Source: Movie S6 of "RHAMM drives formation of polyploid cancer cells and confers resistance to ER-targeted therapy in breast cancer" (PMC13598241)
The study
The authors ask how oestrogen receptor-positive breast cancer cells become resistant to endocrine therapy (fulvestrant), and whether the protein RHAMM and cells with extra genome copies have a part in it. They use mouse tumours, patient samples and cultured human MCF7 breast cancer cells made resistant to fulvestrant (MCF7 FulR).

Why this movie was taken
It follows living MCF7 FulR cells in which RHAMM was knocked down with a short hairpin RNA (shRHAMM); a separate movie shows the shNC control. Cells carry Cenpb-EGFP (green, centromeres/kinetochores) and Tubulin-mCherry (red, microtubules); strong overlap of the two appears orange to yellow. It is a single-panel fluorescence time-lapse of 96 frames, with no clock, scale bar or labels visible in the first and last frames. The companion control movie was taken every 3 min; the interval is not stated for this one and is probably the same.

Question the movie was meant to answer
How do the centromere and microtubule signals, and the cells themselves, behave over time when RHAMM is reduced?

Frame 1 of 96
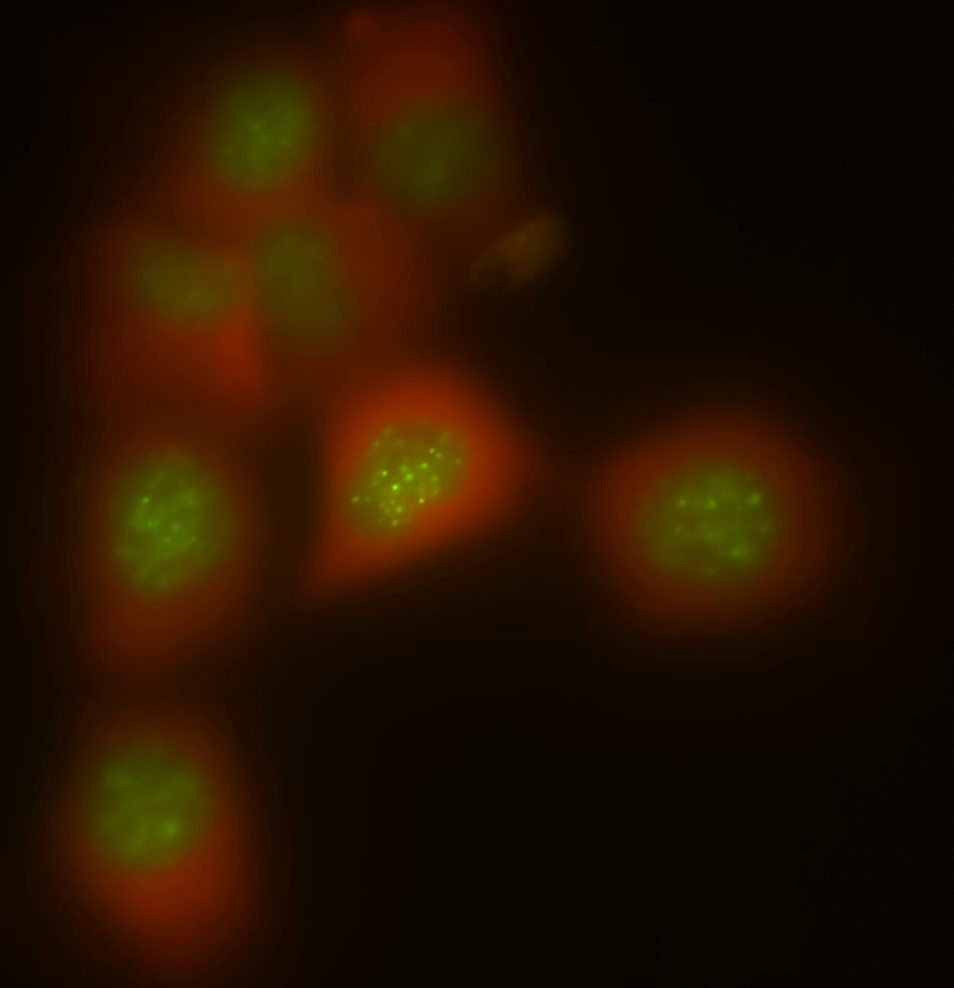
These are MCF7 breast cancer cells that have become resistant to fulvestrant and whose RHAMM has been knocked down. CENP-B-EGFP binds a DNA motif in centromeric satellite repeats, so it marks centromeres throughout the cell cycle; Tubulin-mCherry reports microtubules and unpolymerised tubulin alike. In a normal division, the nuclear envelope breaks down, microtubules build a bipolar spindle, kinetochores attach and align, and sister centromeres separate before the cytoplasm divides. From other work, RHAMM binds microtubules and helps organise spindle poles, partly through TPX2 and Aurora A, and helps orient the spindle [PMC7226759]. Its loss could therefore delay or misdirect mitosis, and a failed division could leave a cell with doubled genome copies. The movie can test whether these cells enter and complete mitosis.

None of the eight or so cells is yet in open mitosis: each nucleus excludes tubulin and holds CENP-B signal, and no spindle or aligned centromere plate is visible. The angular cell at the centre may be closest to division. Its nucleus shows many discrete, scattered centromeres, and its tubulin signal is about one and a half times that of its isolated neighbour, which could mean it has begun to contract and thicken in late G2 or prophase, although simple crowding or higher expression would look similar. Blur hides single microtubules and the centromeres of several clustered cells, so centromere number cannot yet tell us ploidy, nor can one frame show an effect of the knockdown.

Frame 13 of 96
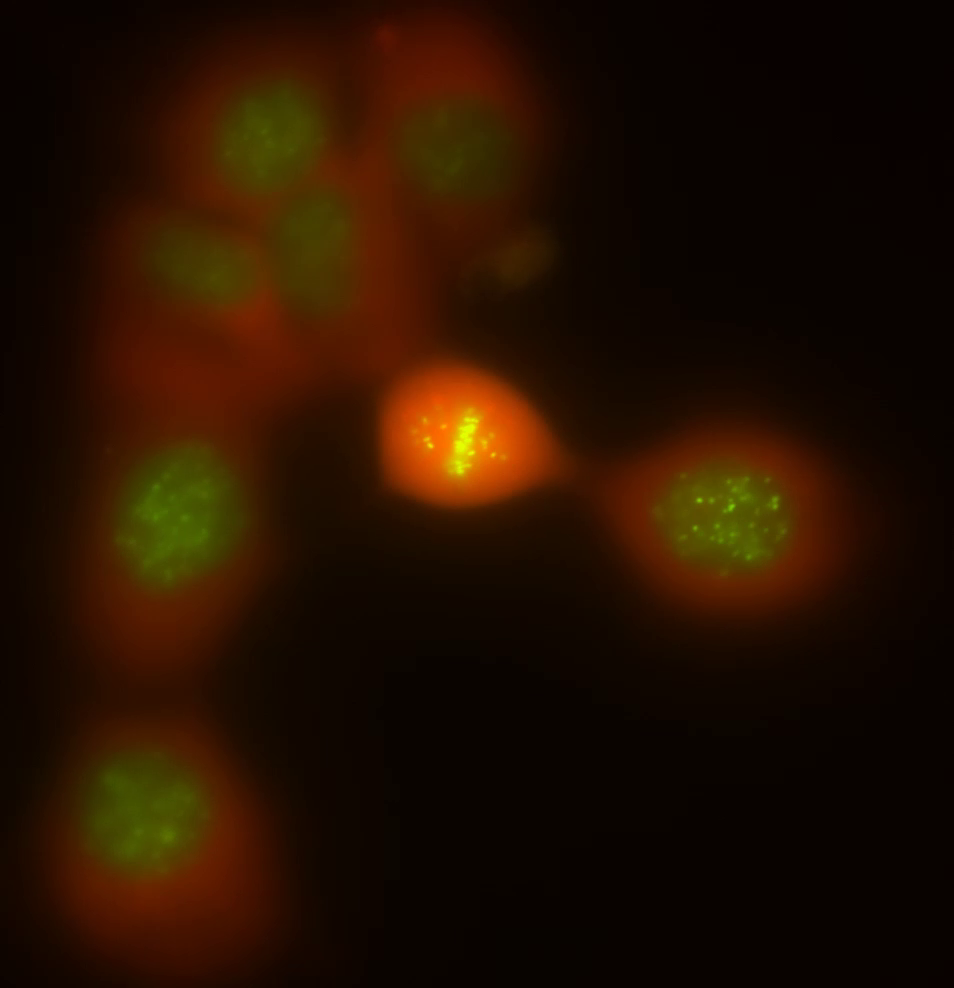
The central cell has entered mitosis and is in late prometaphase, with most chromosomes gathered at a spindle equator but some still stranded. Its nucleus had lost its exclusion of tubulin by frame 2, so the envelope opened within a single frame of the start and the cell must already have been in late prophase then. Its centromeres clustered, and by frames 10 to 11 many had formed a plate. The cell retracted its corners and rounded up, which thickens it and probably explains much of the brighter tubulin signal.

Small groups of centromeres remain on both sides of the plate, from frame 10 to 13. Their placement suggests a bipolar spindle with chromosomes lingering near each pole, probably not yet attached to both. Unattached kinetochores would keep the spindle checkpoint active and delay anaphase. Such stragglers also occur in normal prometaphase, so only their persistence would suggest a congression defect, and linking it to RHAMM needs the control. The other cells remain in interphase.

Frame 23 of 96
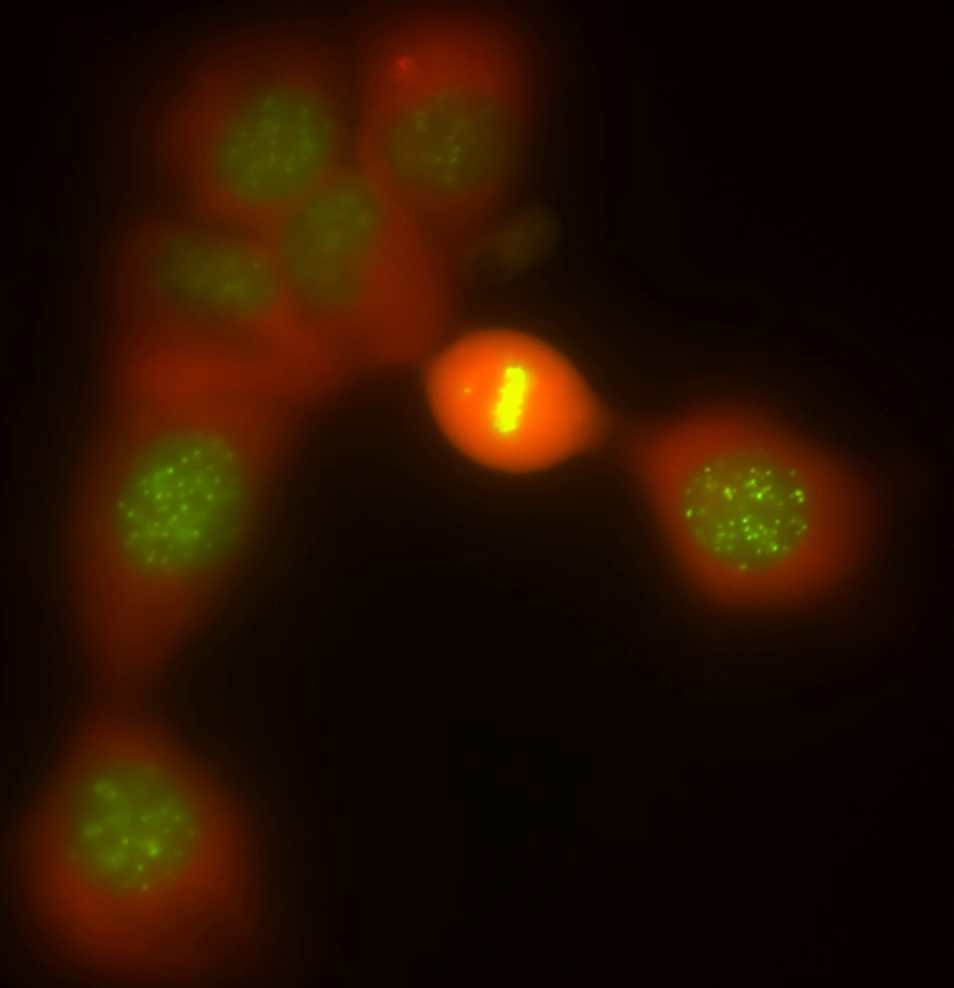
The central cell has nearly completed chromosome congression, but it has not entered anaphase. Its scattered centromeres dropped from small groups on both sides of the plate to a few by frame 16. The side facing the isolated neighbour was clear by about frame 21, leaving one small centromere signal near the opposite pole. Meanwhile the plate became denser and straighter, as expected when microtubules pull paired kinetochores toward opposite poles. This supports a working bipolar spindle and weakens the idea of a general failure to attach or move chromosomes, even with RHAMM reduced.

The remaining chromosome probably still lacks a stable attachment to both poles. In other cells, CENP-E carries such polar chromosomes along microtubules to the equator, and a single unattached kinetochore can delay anaphase, so the checkpoint is probably still on here. If frames are 3 min apart, mitosis has lasted about an hour, which may be slow, but only the control can show whether knockdown is responsible. The other cells remain in interphase.

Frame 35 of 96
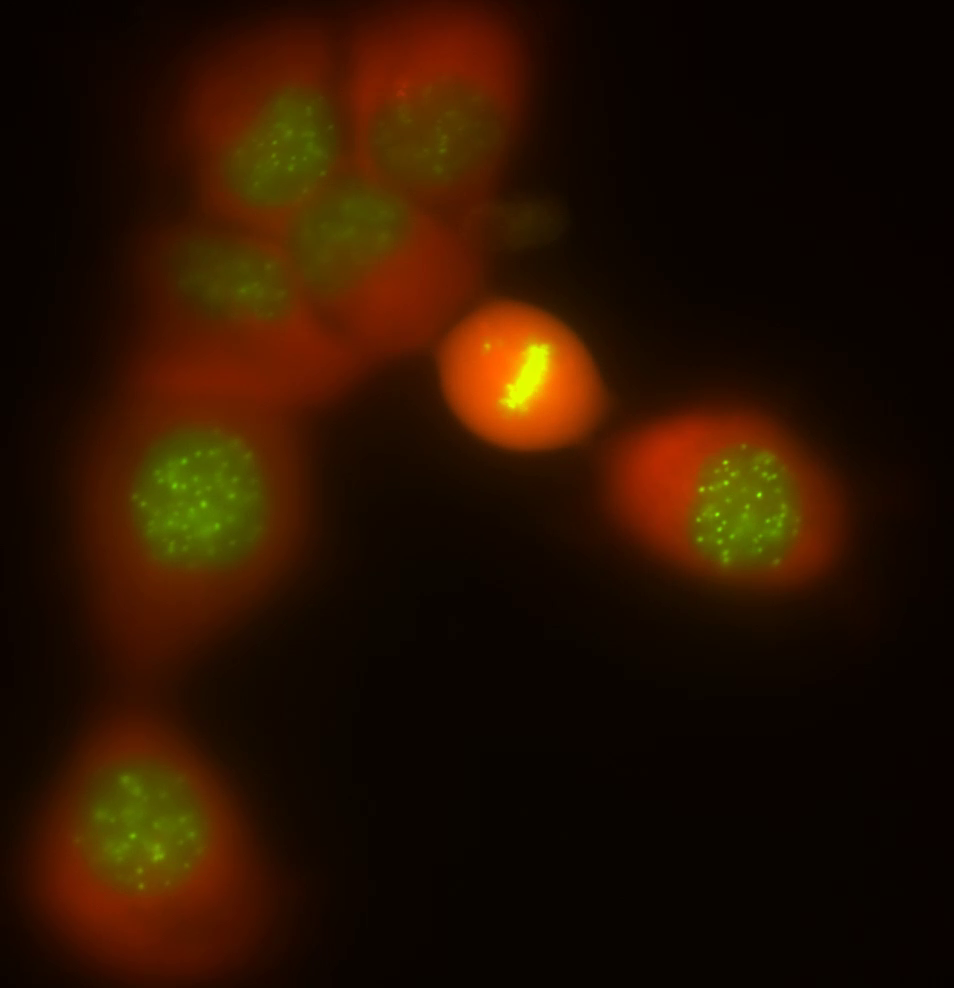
The central cell is held in metaphase: it has made no anaphase move, and a small centromere signal still sits near the pole facing the cell cluster. This persistence strengthens the case for a chromosome stuck at the pole, where it probably lacks attachment to both poles and keeps the checkpoint inhibiting APC/C, so cohesin is not yet cut. At 3 min per frame, about 100 min have passed since envelope breakdown, longer than the roughly 30-60 min typical of many cultured human lines. Slow attachment after RHAMM loss could explain this, but so could MCF7 aneuploidy or imaging stress.

The plate has tilted, and the straggler has swung the same way, so the spindle probably turned as a unit with the chromosome tethered near its pole. In other cells, dynein at the cortex pulls astral microtubules to turn spindles.

The isolated neighbour remains in interphase, but its nucleus now lies off-centre, with tubulin-rich cytoplasm toward the mitotic cell, probably reflecting a shape change or repolarisation.

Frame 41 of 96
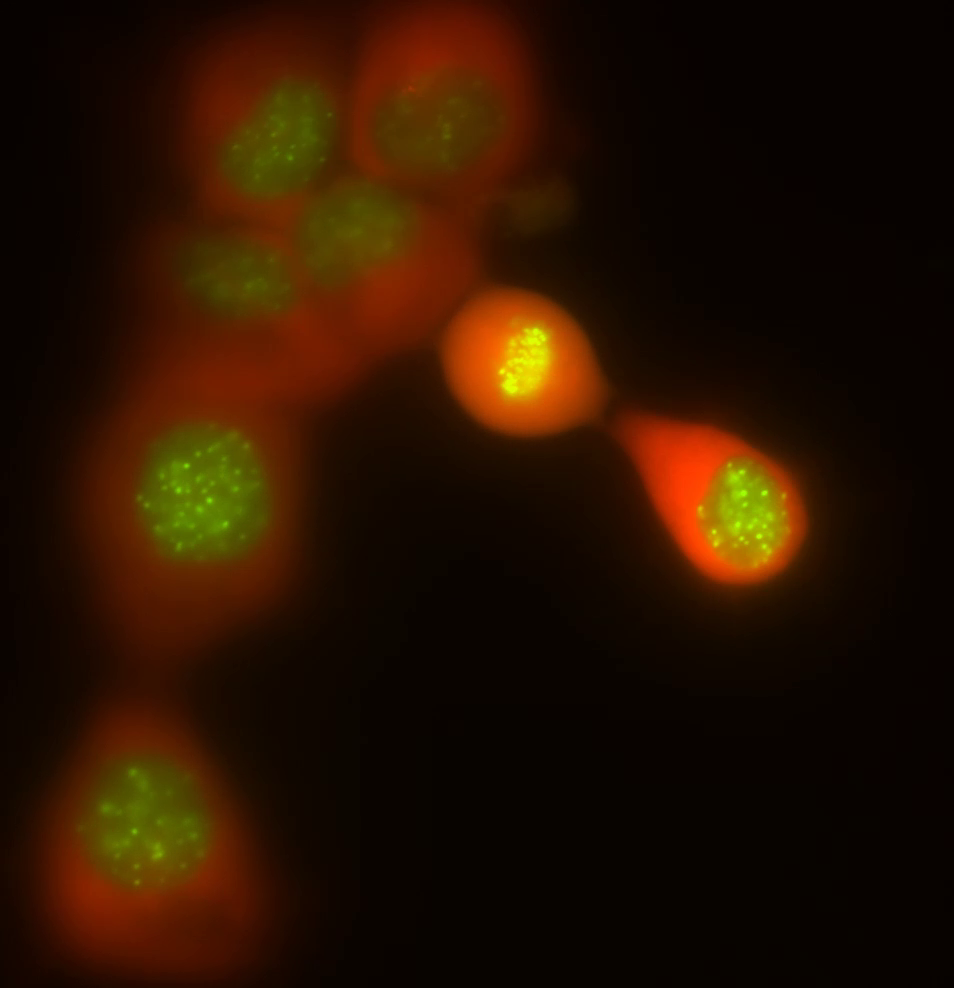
The central cell is drawing its last polar chromosome in toward the plate, which could ease the block described earlier. The straggling centromeres, which had kept a steady distance from the plate, moved closer over frames 37 to 39 and slid toward one of its ends. By frames 40 to 41 only a faint, blurred signal remains beside that end, so the chromosome may have joined the plate or merely left focus. The movement argues against a permanently stuck chromosome and for slow congression, nearly two hours after envelope breakdown if frames are 3 min apart.

The plate then broadened abruptly between frames 39 and 41 into a patch of separate centromeres. Most likely the spindle tipped, so the plate is now seen partly face-on. Early anaphase along a tilted axis or loosening of the plate (such as cohesion fatigue after long arrest) is also possible; no two separated sets or furrow are visible.

The isolated neighbour pulled in its spread edges and became a teardrop, tapering toward the mitotic cell, with denser tubulin signal. Its nucleus still largely excludes tubulin, so this may be retraction or rounding before mitosis.

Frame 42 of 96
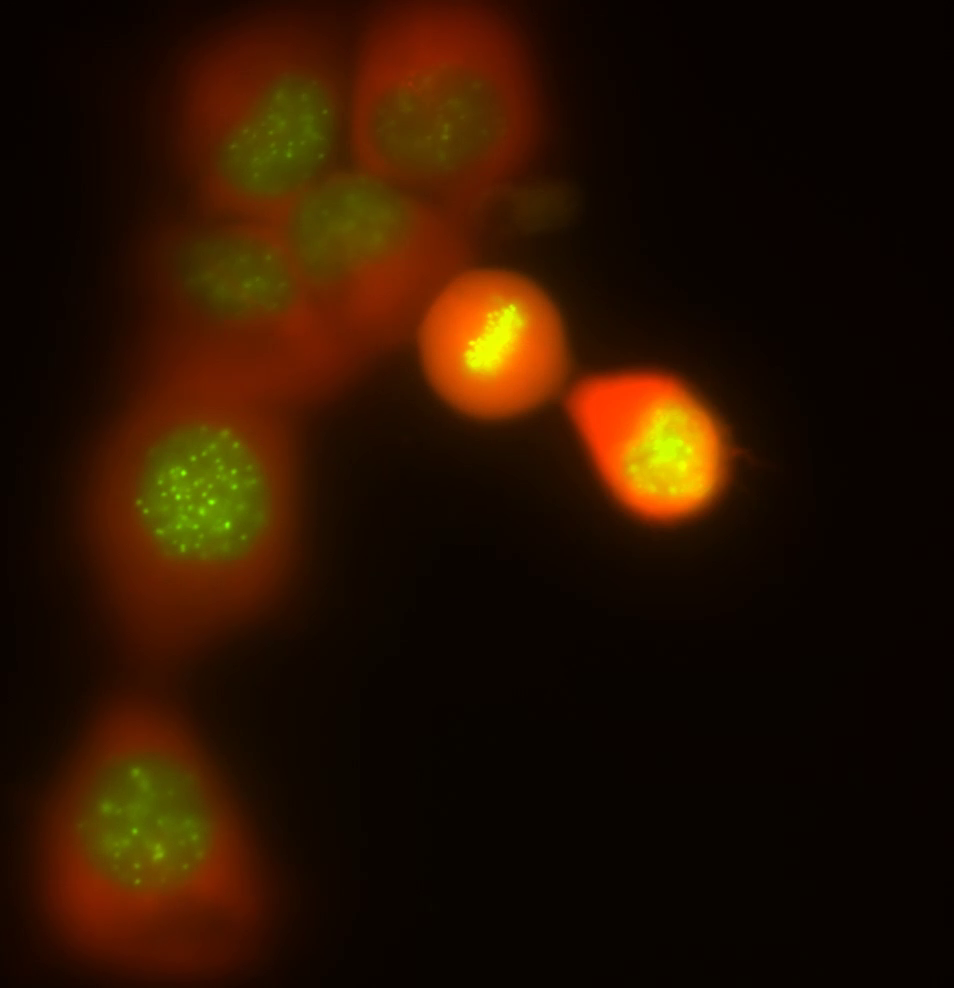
The central cell is still in metaphase, and its centromeres again form a narrow, dense bar, now tilted relative to the last view. This quick return favours a spindle that tipped and turned back over anaphase or cohesion fatigue, which would not normally restore a tight plate. The faint haze beside one end of the plate could be an out-of-focus chromosome, so complete alignment remains uncertain.

The isolated neighbour has contracted sharply and shifted toward the mitotic cell, leaving a thin process, probably a retraction fibre, on its far side. Its rear adhesions probably let go, so actomyosin tension pulled the body toward the remaining contact. The mitotic cell also moved and lost its taper, as if tension between the two had eased.

Tubulin signal now overlaps the neighbour's nucleus more strongly and its centromeres look blurred and crowded. Envelope breakdown is possible, but a thicker, defocused cell would look similar, and the nuclear edge still borders the tubulin-rich cytoplasm.

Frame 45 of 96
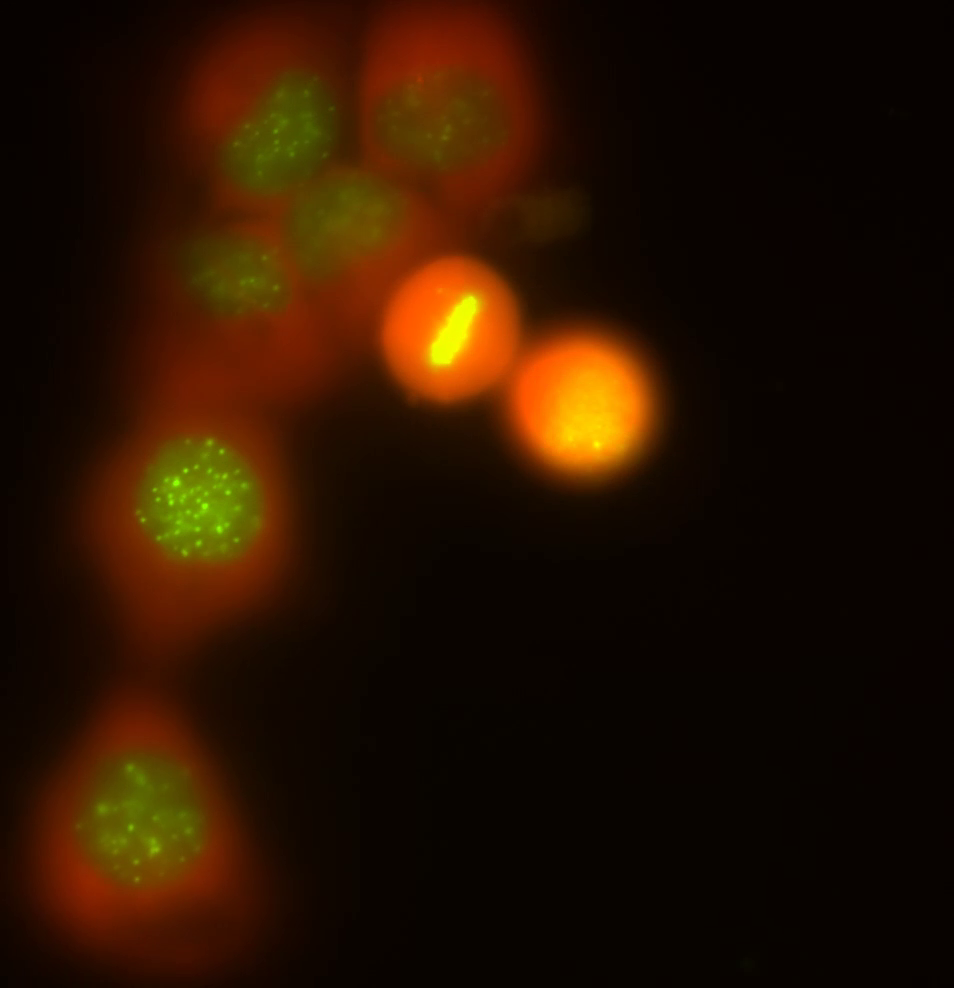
The isolated neighbour has probably entered prometaphase. It finished rounding while its nucleus still bordered the tubulin-rich cytoplasm. Between frames 44 and 45 that border largely dissolved, as the two signals mixed across most of the cell. Envelope breakdown would explain this, because free tubulin can then enter the nuclear space and unbound CENP-B-EGFP can spread out. The earlier contraction was therefore probably prophase rounding, which in other cells is driven by RhoA-dependent cortical actomyosin and loosened adhesions. The cell is thick and out of focus, so a spindle is not yet visible.

The central cell remains in metaphase with a tighter, straighter plate, so its bipolar spindle still holds and cohesion fatigue looks unlikely. A faint centromere-like spot lies clear of the plate on the cluster-facing side in frames 44 and 45. The straggling chromosome therefore probably had left focus rather than aligned, and it could still be sustaining the checkpoint, about two hours after envelope breakdown at 3 min per frame.

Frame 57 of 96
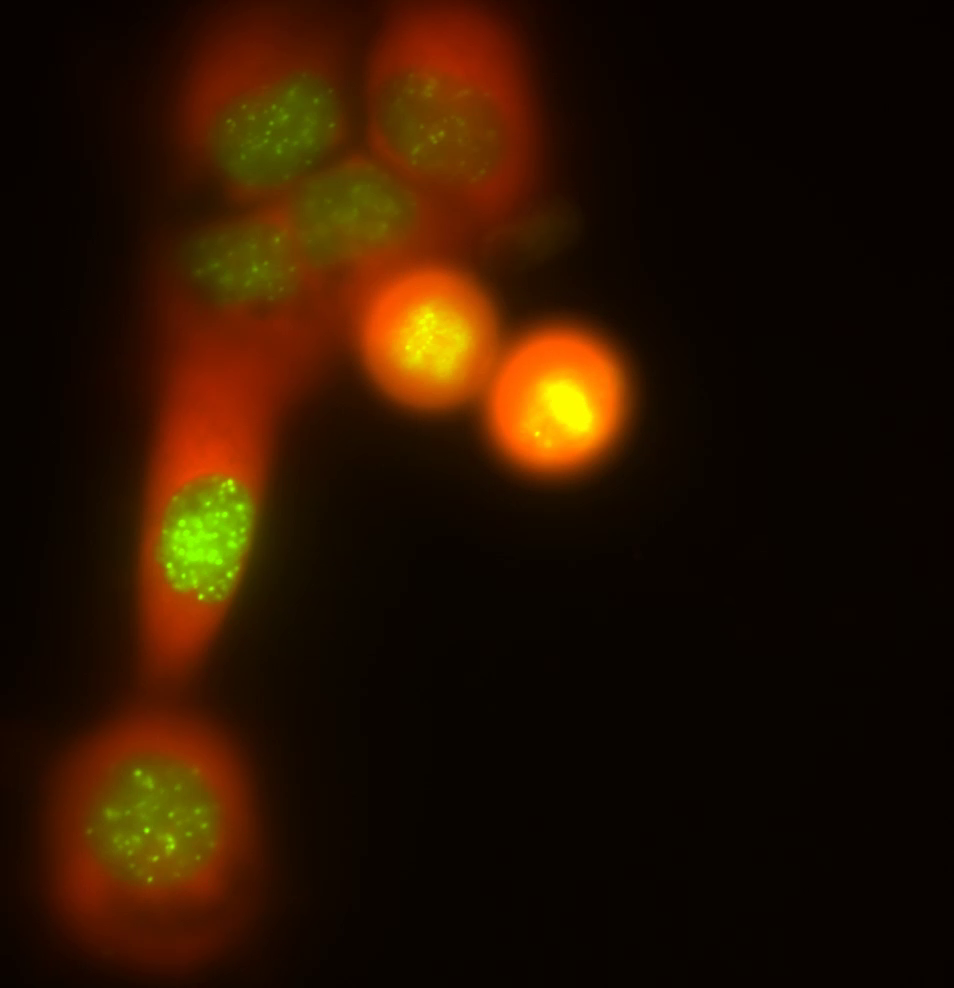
The central cell has just begun anaphase, about 165 min after envelope breakdown if frames are 3 min apart. Its plate widened gradually from about frame 49, as if the spindle were tipping again. At frame 57 the centromeres instead lie in two parallel sets, still close and at different focal depths, with a shallow gap between them. Sister centromeres are therefore probably starting to separate, which would mean the checkpoint is satisfied and separase is cutting cohesin. The faint centromere signal beside the plate was last detectable around frame 50, so the last straggler may have joined the plate some 20 min earlier, although loss of focus would look the same.

The neighbour now confirms that it entered mitosis: its centromeres gathered from a diffuse haze into a compact bar between frames 47 and 57, with a few still stranded to one side. This is late prometaphase congression, and a bar of this kind suggests a bipolar spindle is forming despite RHAMM knockdown.

The interphase cell below the cluster narrowed sharply between frames 55 and 57, and its nucleus became slimmer with stronger CENP-B signal. Its nucleus still excludes tubulin, so this is retraction, possibly early mitotic rounding.

